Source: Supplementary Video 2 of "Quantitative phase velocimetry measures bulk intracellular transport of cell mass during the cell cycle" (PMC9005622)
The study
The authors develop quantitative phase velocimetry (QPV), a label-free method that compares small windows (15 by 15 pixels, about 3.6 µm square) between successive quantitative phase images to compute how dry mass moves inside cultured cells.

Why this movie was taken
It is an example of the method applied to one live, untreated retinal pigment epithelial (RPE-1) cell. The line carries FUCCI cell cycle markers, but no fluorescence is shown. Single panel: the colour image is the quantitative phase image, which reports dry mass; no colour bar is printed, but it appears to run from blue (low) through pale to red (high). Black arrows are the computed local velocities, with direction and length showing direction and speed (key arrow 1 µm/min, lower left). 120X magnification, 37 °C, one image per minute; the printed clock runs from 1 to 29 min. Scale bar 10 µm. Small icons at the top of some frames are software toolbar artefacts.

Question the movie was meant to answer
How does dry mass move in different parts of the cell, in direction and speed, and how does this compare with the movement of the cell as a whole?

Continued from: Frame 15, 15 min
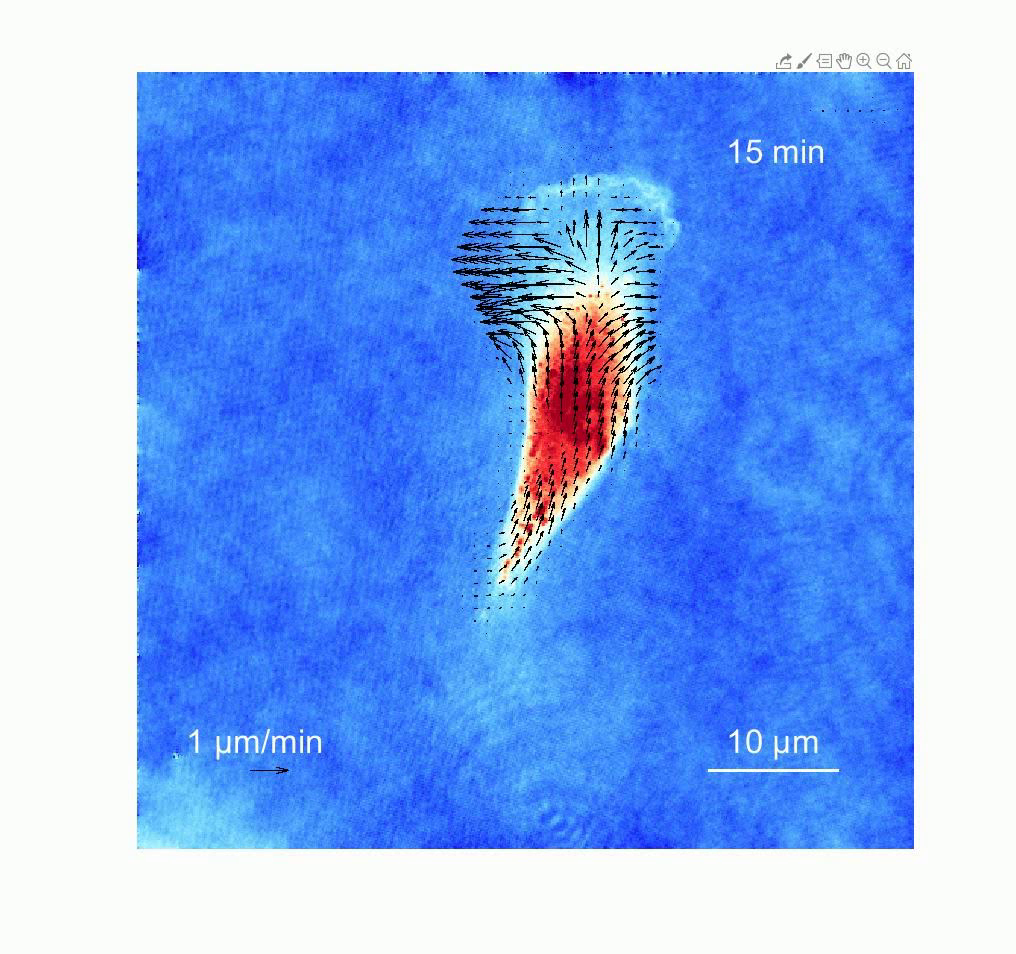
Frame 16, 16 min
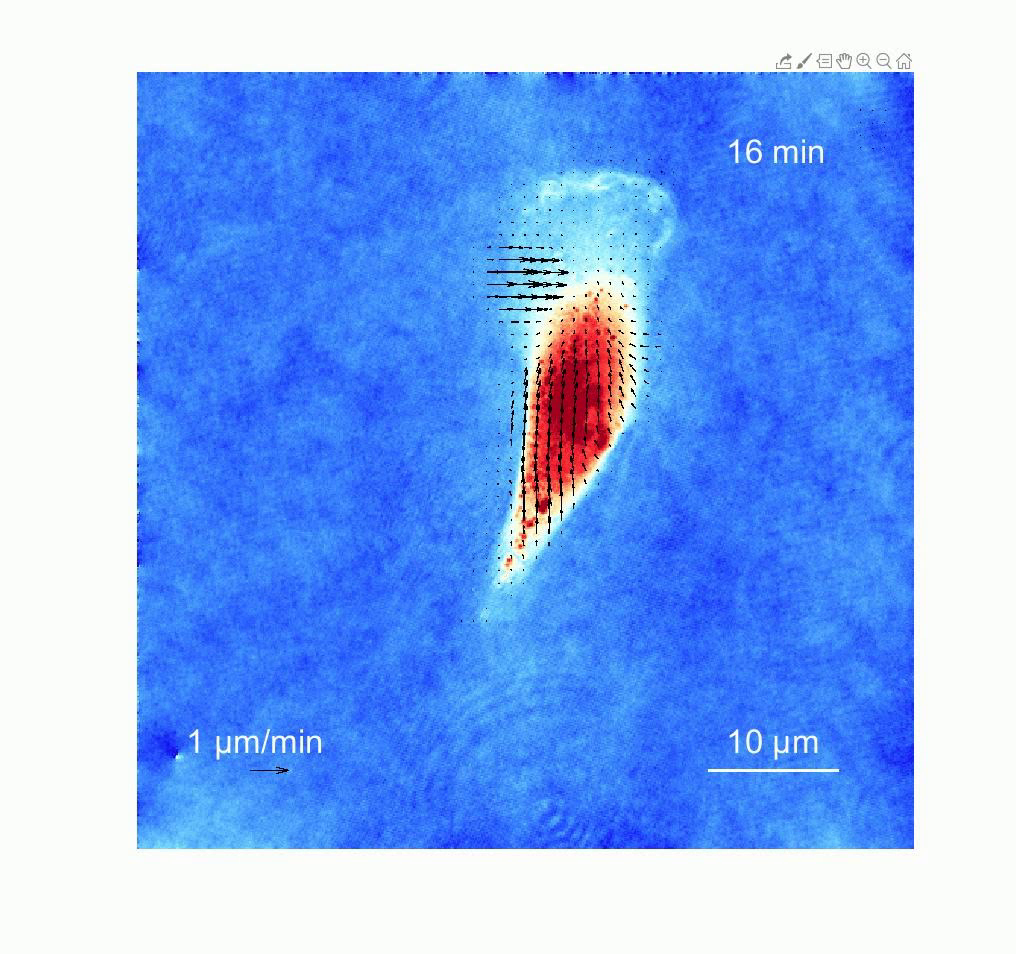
The cell now drives material forward mainly from its rear, while the front of the body follows more slowly. The neck and the rear of the concave flank stream at about 1 µm/min or more, and flow slows to roughly half that toward the front. Granules in the neck have shifted forward by about 1 µm since 15 min and the body by about half as much, so this motion is real. The tail tip holds its place, so the tail is probably emptying forward against a lasting adhesion, perhaps driven by rear actomyosin contraction.

Faster flow behind than ahead should pile up mass, and the body's front shoulders do look fuller. The convex flank now flows inward, so the fan seen at 15 min was transient.

Most of the lamella is quiet, and its corner ruffle has relaxed into a thinner, smoother rim without clear advance. The sharp inward sweep on the concave side reverses the previous minute's outward flow while the margin shows no matching shift, supporting tracking error.

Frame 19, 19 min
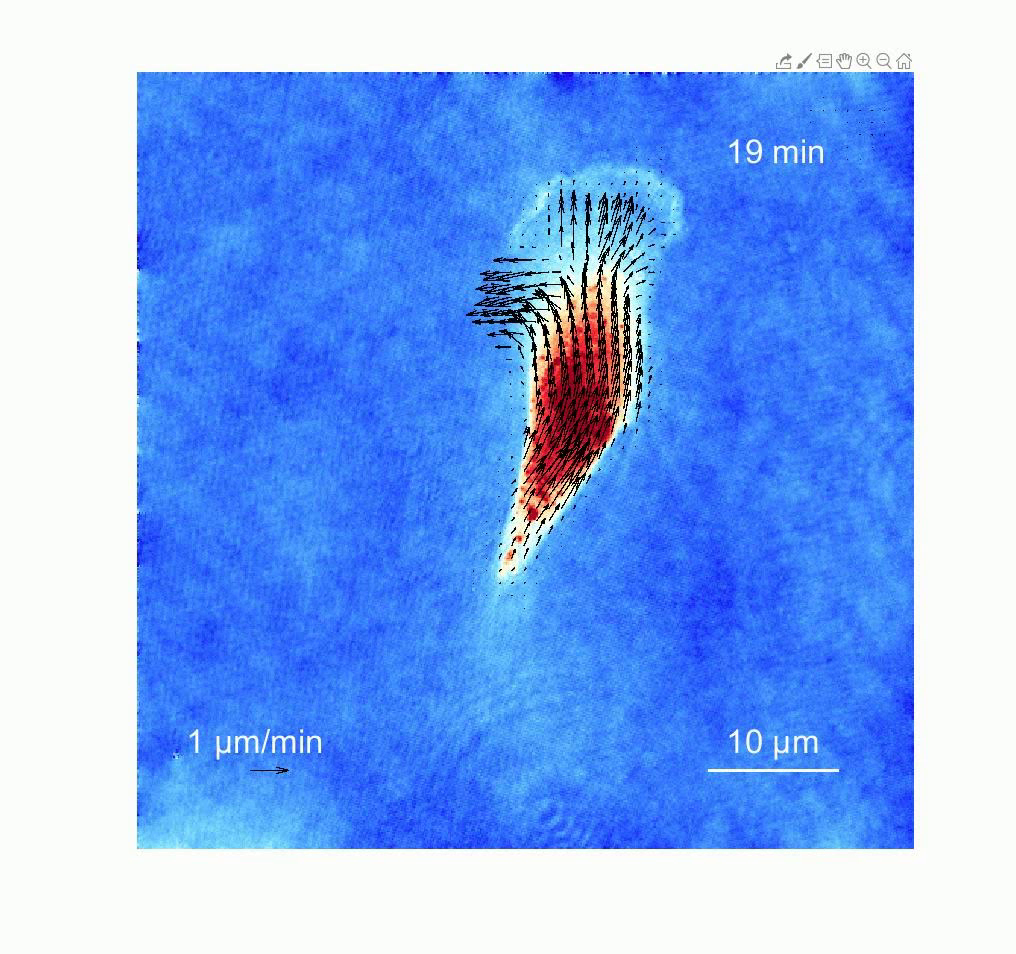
The cell slows, then mounts its widest forward surge so far. At 17 min only the core and rear flow forward, and by 18 min the motion is slower and turns diagonally toward the convex flank, opposite to the earlier drift. At 19 min mass streams along the tail's axis, bends into the body and continues into the lamella, mostly near 1 µm/min or more. This continuity fits rear actomyosin contraction and front traction acting together, although the map cannot separate them.

The neck granules have crept forward by roughly 1 µm since 16 min and the body by a similar amount or less, in keeping with the slow flow up to 18 min; the body's rear looks denser and its front tapers into the lamella. The faint tip behind the tail granules has nearly vanished, and those granules now edge forward; the tail may be starting to release, but the hazy background leaves this uncertain.

The front rim gains somewhat under 1 µm, with a slight bulge at one corner. Small round bodies at the lamella's base could be vesicles, perhaps macropinosomes from ruffling. The fast sideways flow beyond the concave flank again lacks matching margin movement.

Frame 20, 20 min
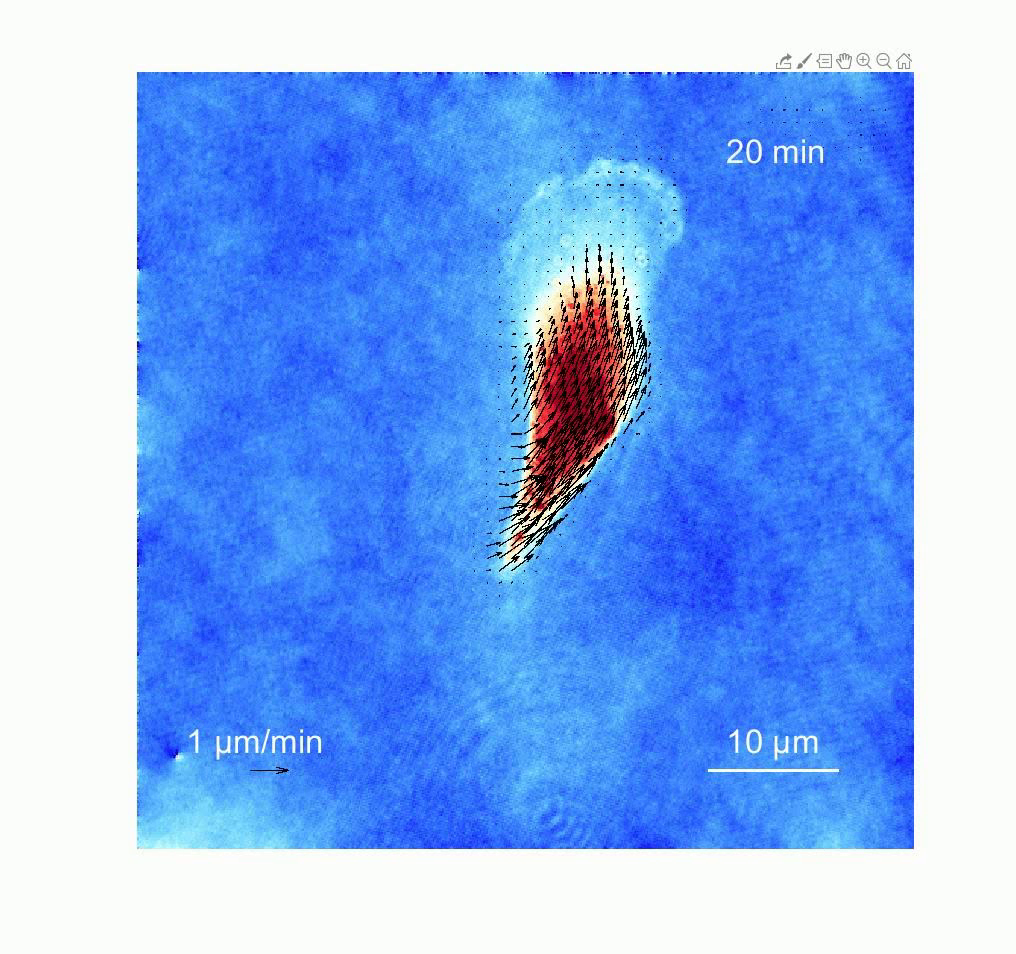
The cell's forward drive now reaches the tail: mass flows at about 1.6 µm/min from close to the tip through the neck, diagonally along the tail's axis toward the convex flank, then turns forward in the body and slows toward the lamella. In the last minute the largest neck granule has shifted along this path by roughly 1.5 µm, and the tail's pale end has thinned and drawn in by one to two micrometres. The rear adhesion is probably loosening or slipping under actomyosin tension, though one step cannot establish detachment.

The body itself has advanced nearly 1 µm since 19 min, its fastest step so far. Material still arrives from behind faster than it leaves in front, so it should accumulate, and the body's front shoulders do look fuller.

The lamella falls quiet while its rim pushes out slightly in a scalloped bulge, so local actin assembly can advance the edge without strong flow behind it. The sheet-wide stream and sideways jet of 19 min vanish with little change in the lamella's shape, so that surge probably did not reach far into it. Ring-like bodies on both sides of the lamella's base remain consistent with macropinosomes.

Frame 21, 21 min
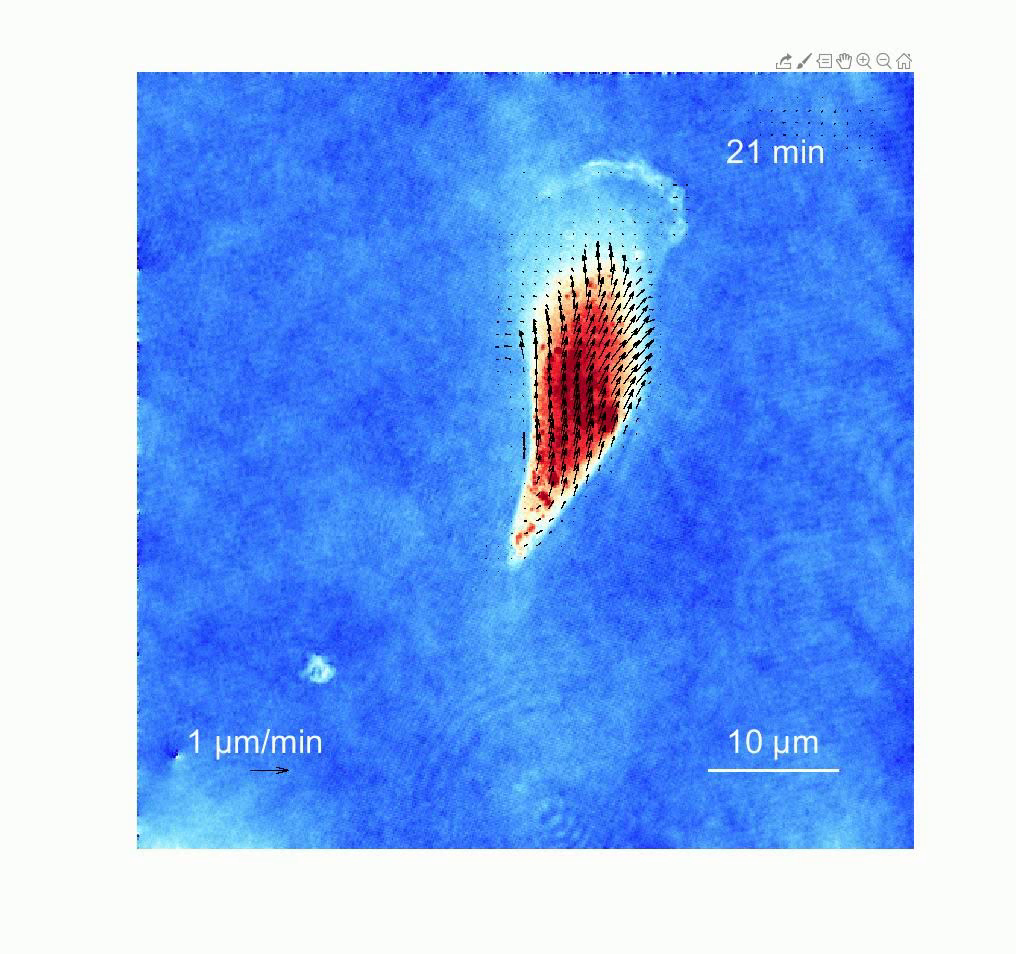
The cell now draws its tail in while the body keeps moving forward. Since 20 min the tail's end has shifted inward by one to two micrometres, and the largest neck granule has advanced by about 1.5 µm. A second step in the same direction strengthens the case for a slipping or partly released rear adhesion under actomyosin tension. Tail vectors are now near zero, so the retraction probably comes in jerks.

The body flows forward at about 0.7 µm/min and fans toward the convex flank. It has advanced about 0.8 µm since 20 min, dense rear corner included, while its front edge gains about half as much. The cell is therefore shortening from behind.

The lamella stays quiet, and last minute's bulge gains little further ground. Its rim brightens at the front and on the convex side but fades on the concave side, suggesting that ruffling is becoming more one-sided. A ring-like body at the lamella's base now looks more compact, as a shrinking macropinosome would, though focus could also explain it.

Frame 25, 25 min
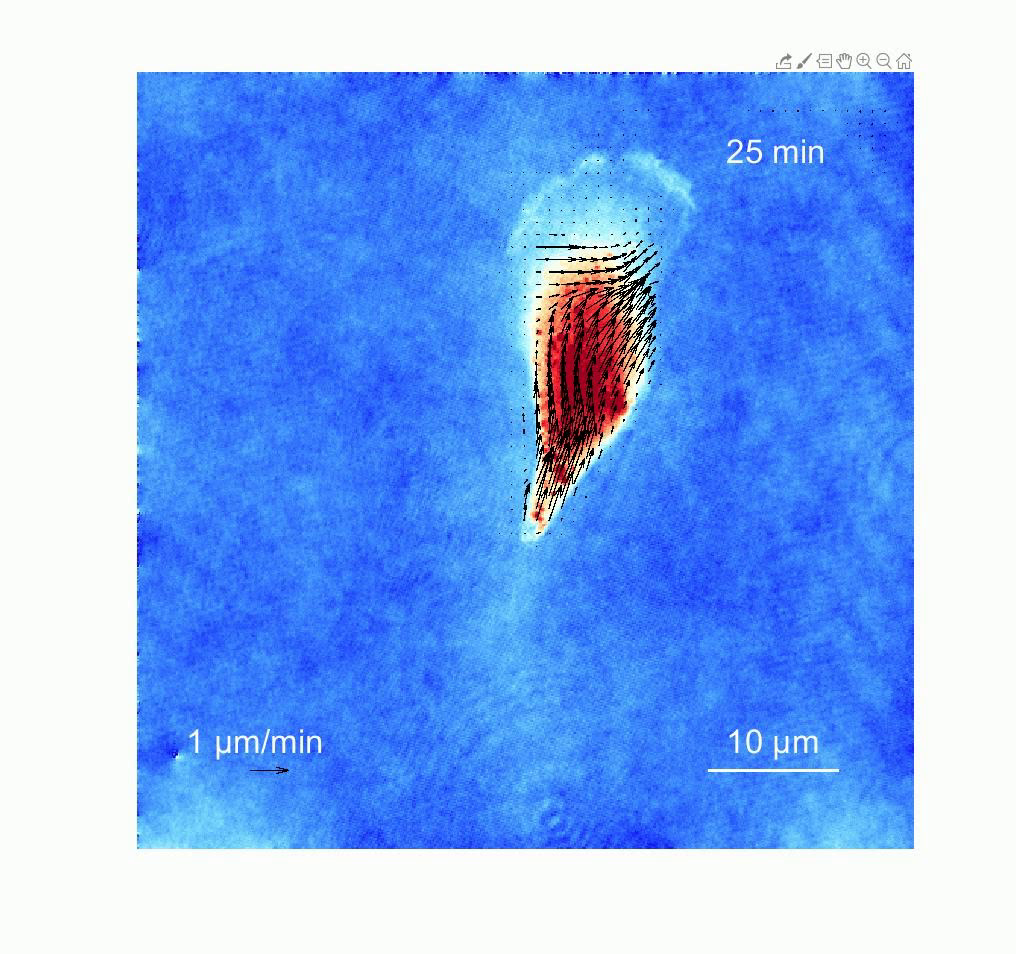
The cell now pulls in its rear for real, and its body travels with it. The tail tip and the granules in tail and neck have moved about 4 µm forward over these four minutes, mostly along the same diagonal path, as expected if rear adhesions have let go or are slipping under actomyosin tension. Retraction is uneven: the tail granules moved only about a third of a micrometre between 21 and 22 min, matching the near-zero vectors there, then roughly 1 µm or more each minute.

Flow at the rear reaches more than 1 µm/min. The body has moved about 2.5 µm forward and slightly toward the convex flank, and its dense rear corner has moved a similar distance, while its front edge has gained somewhat less and become blunter. Mass arriving from behind is probably filling the front. The leading rim gains only about half a micrometre, so the cell is still shortening. A clear rim also returns on the concave side, probably a renewed ruffle.

At 25 min flow at the body's front turns sharply toward the convex flank; the margin has not followed, so this swing is less certain.

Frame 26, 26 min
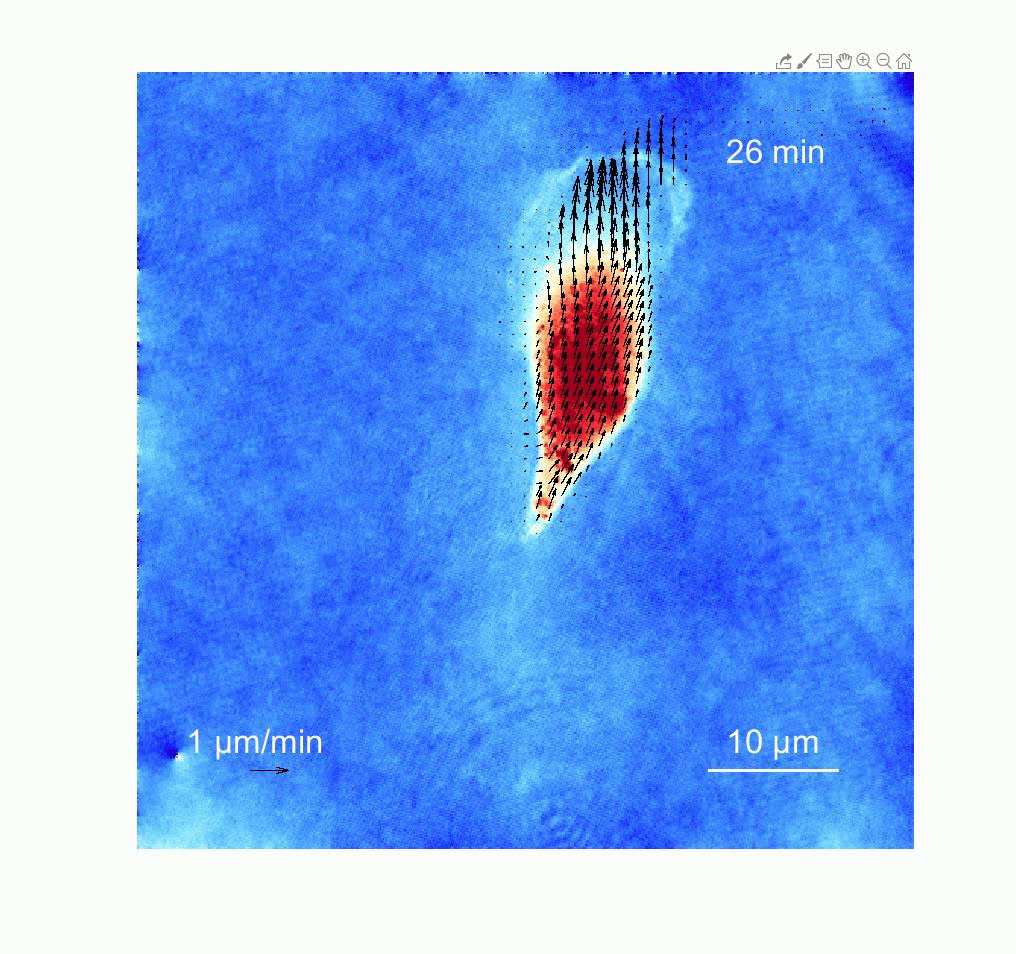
The cell keeps retracting its rear, while the body's front reshapes more than it advances. Granules in the neck and tail move forward together by about 1.4 µm, faster than their average since 21 min, as expected if actomyosin tension is drawing the tail cytoplasm in. The pale tip follows less far, so it is probably thinning into a still-attached remnant as its contents leave.

The dense rear corner of the body barely moves, so material from the tail is packing in behind it. The body as a whole still shifts about half a micrometre forward, and its blunt front becomes rounder as the shoulder on the concave side draws in, which lends the sideways flow at 25 min some support.

Flow in the body is about 0.65 µm/min, diagonally forward. A faster stream runs through the lamella; the vectors that continue beyond the rim, where there is no cell, must be tracking error, while those inside it may be partly real. The rim's thick band thins at the front and persists along the corner on the convex side, consistent with a ruffle folding back or disassembling.

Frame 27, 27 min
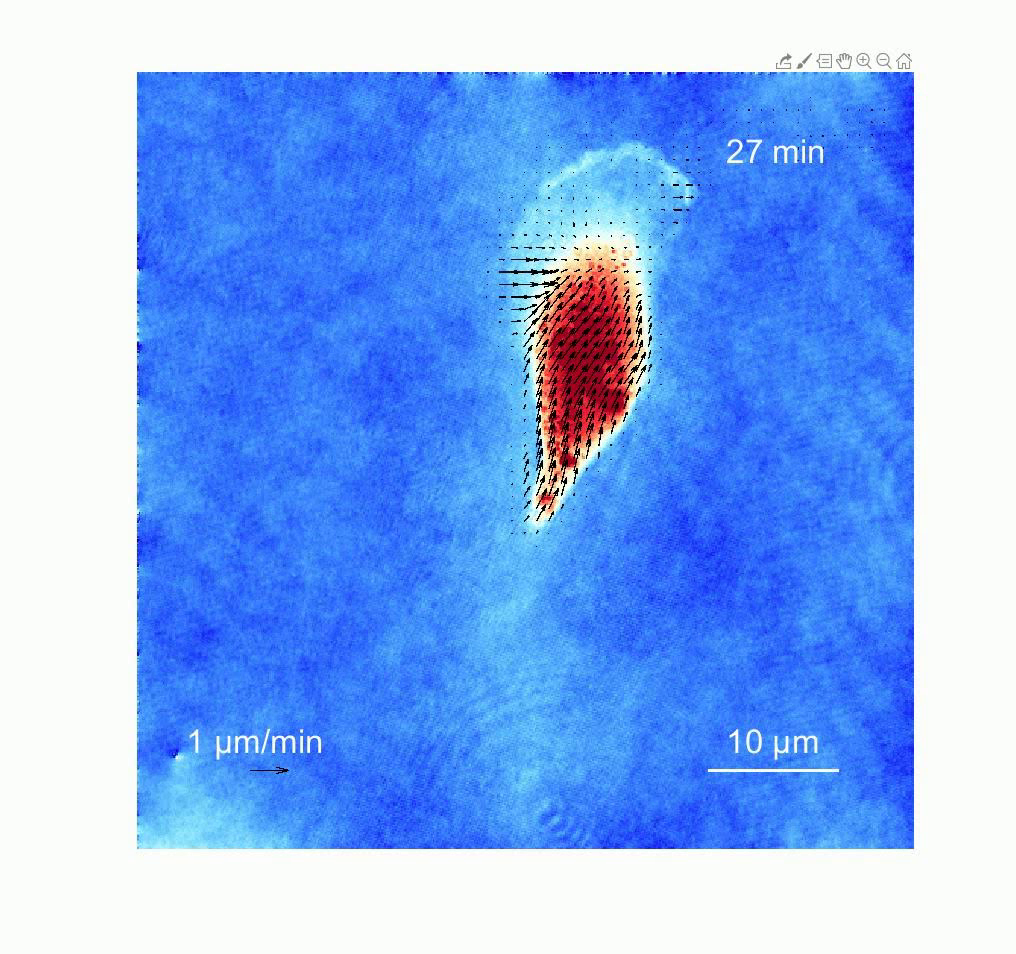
The cell now advances at both ends: the rear still retracts, and this time the front gains ground as well. The tail granules move forward by nearly 1 µm and the pale tip draws in by about as much, as if the remnant I described at 26 min is slipping free or emptying.

The front of the body extends roughly 1–1.5 µm into the lamella and carries a few small granules into its base, while the bulk of the body moves only about 0.3 µm and its dense rear corner hardly at all. The body is thus stretching forward rather than shifting as a block. The shoulder on the concave side draws in, supporting the sideways flow there, though not where those vectors run beyond the body. Uneven cortical contraction probably steers mass diagonally forward.

The rim advances by about 1 µm and sharpens at the front as both sides fade, consistent with actin assembly or ruffling concentrating there. Body front and rim have both followed the forward stream shown at 26 min, though by less than its longest vectors implied. The lamella is now mostly quiet.

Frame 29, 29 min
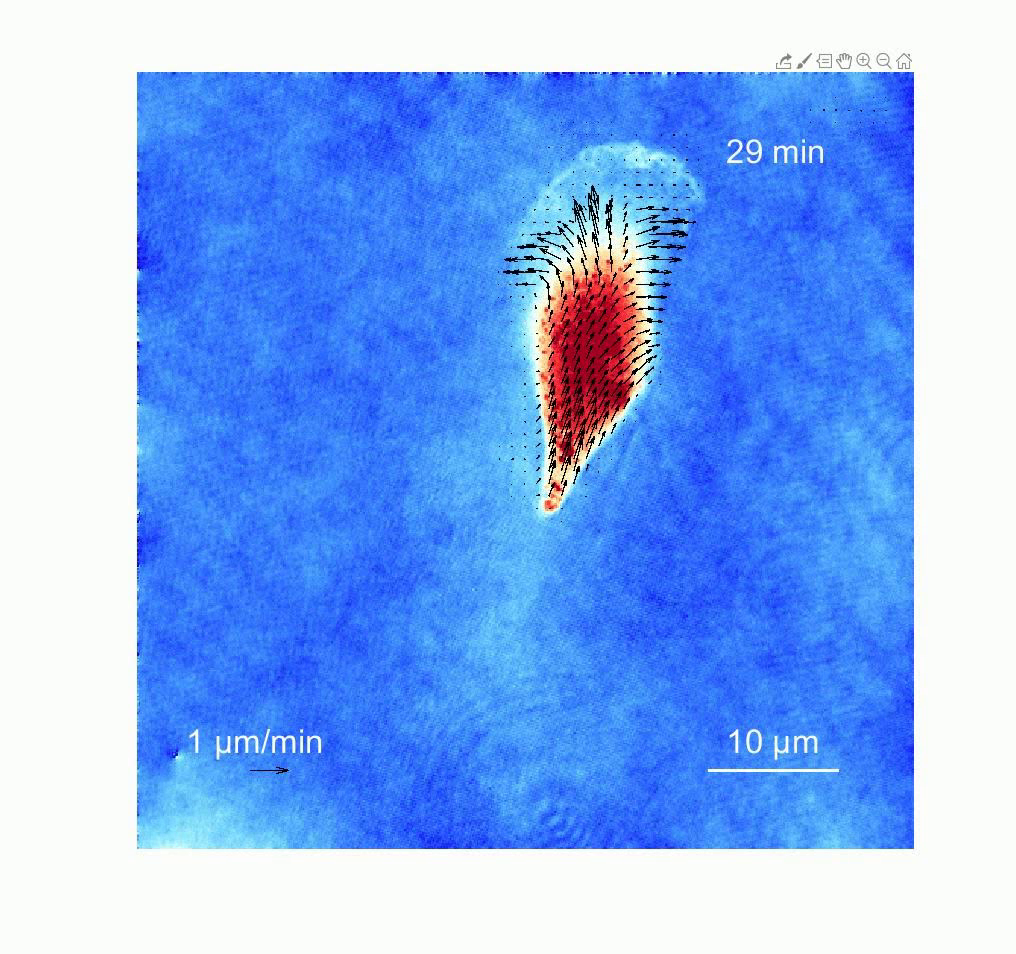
The cell continues to shorten from behind, moving mass from its rear toward a front that gains little ground. The tail tip and the granules beside it move forward by about 2.5 µm in two minutes. The neck granule shifts only about 1.5 µm and the body 1–1.5 µm, so the tail is compacting against the body. The tip is now blunt, with granules close to its end, so it looks more like a slipping or released rear being drawn in than the emptying remnant I proposed at 26 min.

At 28 min the body's front turns toward the convex flank, and that flank bulges slightly by 29 min. The last map fans forward and to both sides at about 1 µm/min or more, but it describes the minute after this final frame, so the movie cannot show whether the margins follow. Pressure-driven spreading is possible; tracking error in the thin sheet is as likely. A thicker, irregular band along the rim suggests renewed ruffling.

Across the movie, regional flow changes within minutes, but the body's flow largely equals its own steady advance, about 12 µm in 28 min, which roughly doubles in pace once the rear gives way.

